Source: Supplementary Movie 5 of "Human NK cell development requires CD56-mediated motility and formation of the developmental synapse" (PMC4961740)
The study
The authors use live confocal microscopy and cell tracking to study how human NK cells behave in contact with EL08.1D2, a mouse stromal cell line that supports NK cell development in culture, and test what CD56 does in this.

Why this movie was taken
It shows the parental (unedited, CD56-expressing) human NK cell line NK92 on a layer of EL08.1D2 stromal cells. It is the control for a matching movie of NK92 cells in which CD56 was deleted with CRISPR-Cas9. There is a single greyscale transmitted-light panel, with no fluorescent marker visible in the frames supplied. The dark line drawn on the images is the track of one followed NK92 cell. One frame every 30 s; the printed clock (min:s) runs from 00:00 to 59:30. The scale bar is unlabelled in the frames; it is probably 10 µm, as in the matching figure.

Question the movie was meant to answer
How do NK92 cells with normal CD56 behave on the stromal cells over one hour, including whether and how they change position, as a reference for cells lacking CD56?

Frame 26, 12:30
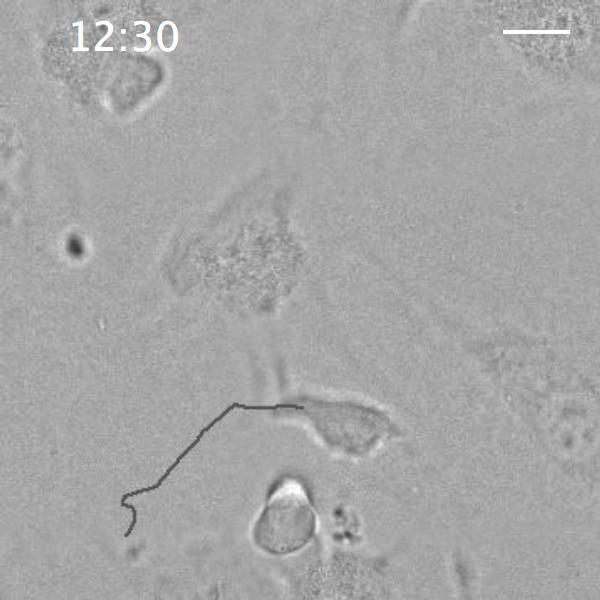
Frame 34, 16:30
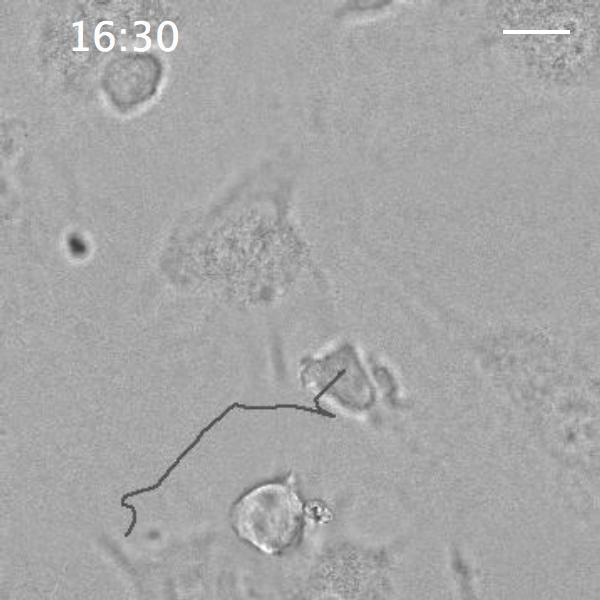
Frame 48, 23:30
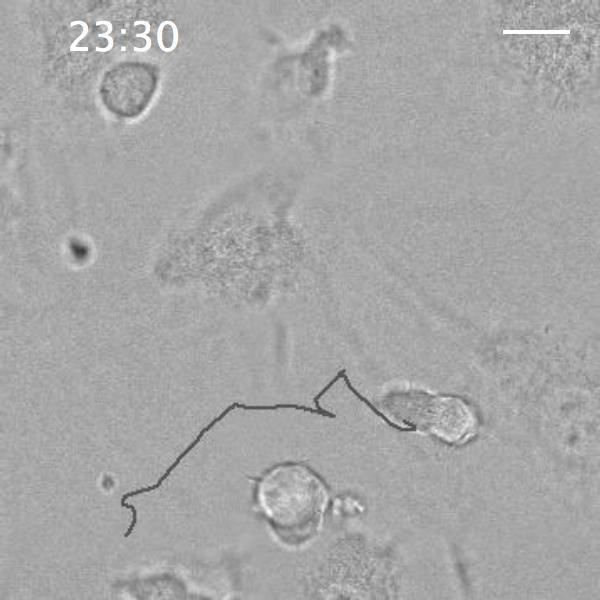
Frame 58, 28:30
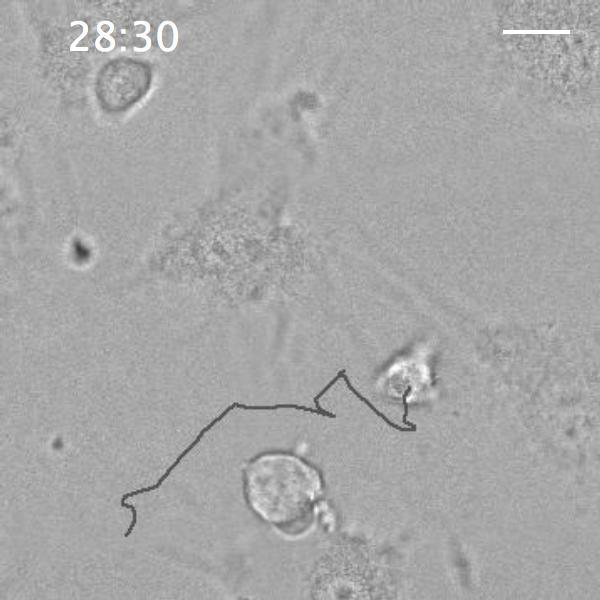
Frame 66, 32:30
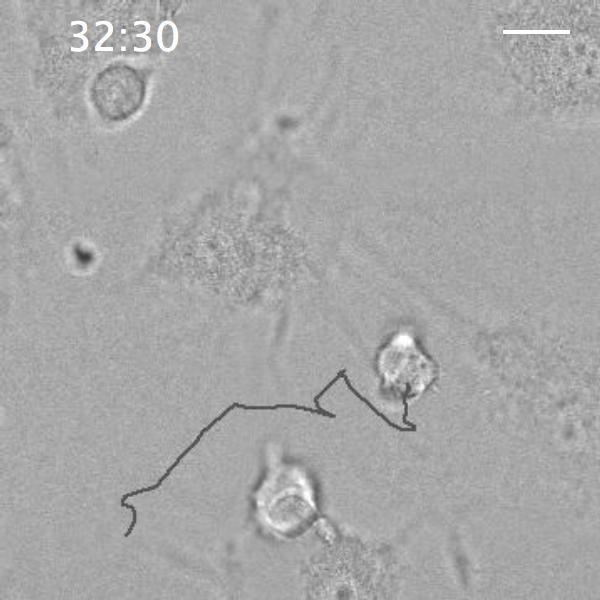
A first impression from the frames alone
Stalled cells look caught halfway through the stromal sheet, with one part below it and one part above. Frames show: the tracked cell is dull and flat during its whole run. At 22:00-23:30 its front turns bright and granular while its rear stays dull, and displacement stops in the same interval. The lower cell follows a similar sequence: at 11:30-12:30 a small bright cap sits on a dull body, the bright part grows, and a sharp-edged dull disc about 7 µm wide (if the bar is 10 µm) remains for most of the hour. Established knowledge: lymphoid cells can move beneath stromal cells (pseudoemperipolesis), where they look phase-dull, while cells on top look bright. Inference: the fast run may have taken place under stroma. The stall would then be an incomplete passage up through a gap, with the dull rear or disc as the part still below, perhaps holding the nucleus. This joins the stall, the rimmed discs and the bright/dull change under one cause, which the notes treat separately.

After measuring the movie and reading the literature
Stalled killer cells: dull foot, raised bright body
Two human natural killer cells in one movie stop travelling with a small dull part staying low while a bright body rises beside or above it. Whether the dull part is trapped under the supporting cell layer, or is just the attached tail the authors already describe, cannot be told from this film.

The deciding tests, a z-stack with a labelled stromal membrane and NK92 without stroma, do not exist for this movie. The claim that stalled cells are caught halfway through the sheet therefore stays untested.

What is seen is a split appearance in 2 cells of about 6. The tracked cell runs as a flat dull cell, 15-20 µm net in each of three 14-frame windows. A sharp line crosses it at frames 38-42, its front turns bright at 46-48, and a compact dull rear remains. In frames 50-120 the darkest spot lies within 3 µm of one point in 49 of 71 frames, while the brightest spot does so about its own median in only 10. The body moves mostly within a 135-degree sector. The lower cell grows from dim spots, gains a bright cap at frames 23-26 and later covers a sharp dull disc. Focus drifts over the hour but cannot make one cell both bright and dull in one frame. A low dull part and a raised bright part is the likely reading, inferred from contrast.

Results against burial: a third long-stalled cell, at the top left, has no bright part. My automated brightness measure showed no step at the stall. The CD56-knockout movie also has a split cell, arranged the other way. The paper's tethered primary cell looks similar, and its Fig. 3a shows a terminal knob without stroma. In a published system where T cells were shown to be under endothelium, they moved slower there, so a fast run under stroma is not favoured.

Results for it: one cell dwindles to a dark spot by a stromal cell, and three appear as growing dim patches. Before appearing, one of the three sites is as blank as empty field (2.4-4.4 against 1.8-3.7), while raised cells read 24.5-42.0; the other two sites are raised slightly by stroma or debris. Methods state a confluent layer, and the T-cell paper describes a similar split during crossing.

I give an exposed uropod tether about 48% and passage through stroma about 30%; they can coexist. The source reports the tether in primary cells and only tracks for NK92 (Fig. 4); Supp. Figs 2 and 6 do not settle it. If true, it is a new case of a known behaviour.

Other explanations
1. Uropod tether ('developmental synapse') with no stroma in between, about 48%. FOR: Movie 4 shows an anchored CD56-rich tip, a body that turns bright with a dark outer rim, and a rimmed disc within the body at frame 49. Almost 360 degrees of rotation is reported. Fig. 3a,c shows terminal knobs, one without stroma; Supp. Fig. 6B shows a knob overlapping stromal NCAM in one plane, which does not say above or below. AGAINST: the lower cell's disc (7-10 µm) is wider than the 4 µm knob; rotation here is mostly within 135 degrees; a tether does not explain cells fading in and out. My brightest-CD56 spot in Movie 4 jumps about, so I withdraw any claim that its knob was tracked as fixed or as travelling. Tether and burial can coexist.
2. Foot on bare gelatin in a gap, about 10%. FOR: smooth areas look empty. AGAINST: Methods say confluent.
3. Two overlapping cells, about 5%. FOR: two dim bodies at the lower site, frames 20-23. AGAINST: one shrinks as the other grows.
4. Disc is the nucleus, about 4%. AGAINST: the tracked cell's dull part is a terminal lobe.
5. Focus drift alone, about 3%. Real, but cannot give opposite contrast within one cell in one frame.

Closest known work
PMC5810271 (opened by passages), nearest for the burial idea: T cells crossing endothelium seen with one part on top and one part below, then crawling flattened, larger and slower underneath. Same: split appearance during crossing, flat cells below. Differs: T cells, endothelium, layer position confirmed by reflection microscopy, and slower rather than faster movement below.
PMC4961740 (source, opened): pivoting primary NK cell anchored at its rear; no burial considered.
PMC13564093 (opened by word search only): CXCR4 and stromal-NK interaction; passages returned say nothing on cells beneath stroma.
PMC8167051 and PMC3878567 (abstract openings only): neutrophils under endothelium; lymphocytes through endothelial and stromal layers.
Left as new, if true: NK92 doing this under EL08.1D2, with stalls linked to crossing. Pseudoemperipolesis of lymphoid cells under stroma is known to me from memory, not tested here.

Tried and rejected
Automated bright/dull fraction against speed: no step at the stall, and invalid because rims count as bright and outlines merged after frame 49. Fixed-window bright/dull areas: contaminated by rims and stroma. Narrow-window anchor SD: over-optimistic, replaced by 49 of 71 frames within 3 µm. Body swinging in all directions: not upheld. Movie 4 CD56-spot tracking: unstable. CD56-KO as clean negative control: rejected, its tracked cell also shows bright and dull parts. Focus drift as sole cause: rejected. Searches for NK cells beneath stroma: no direct match.

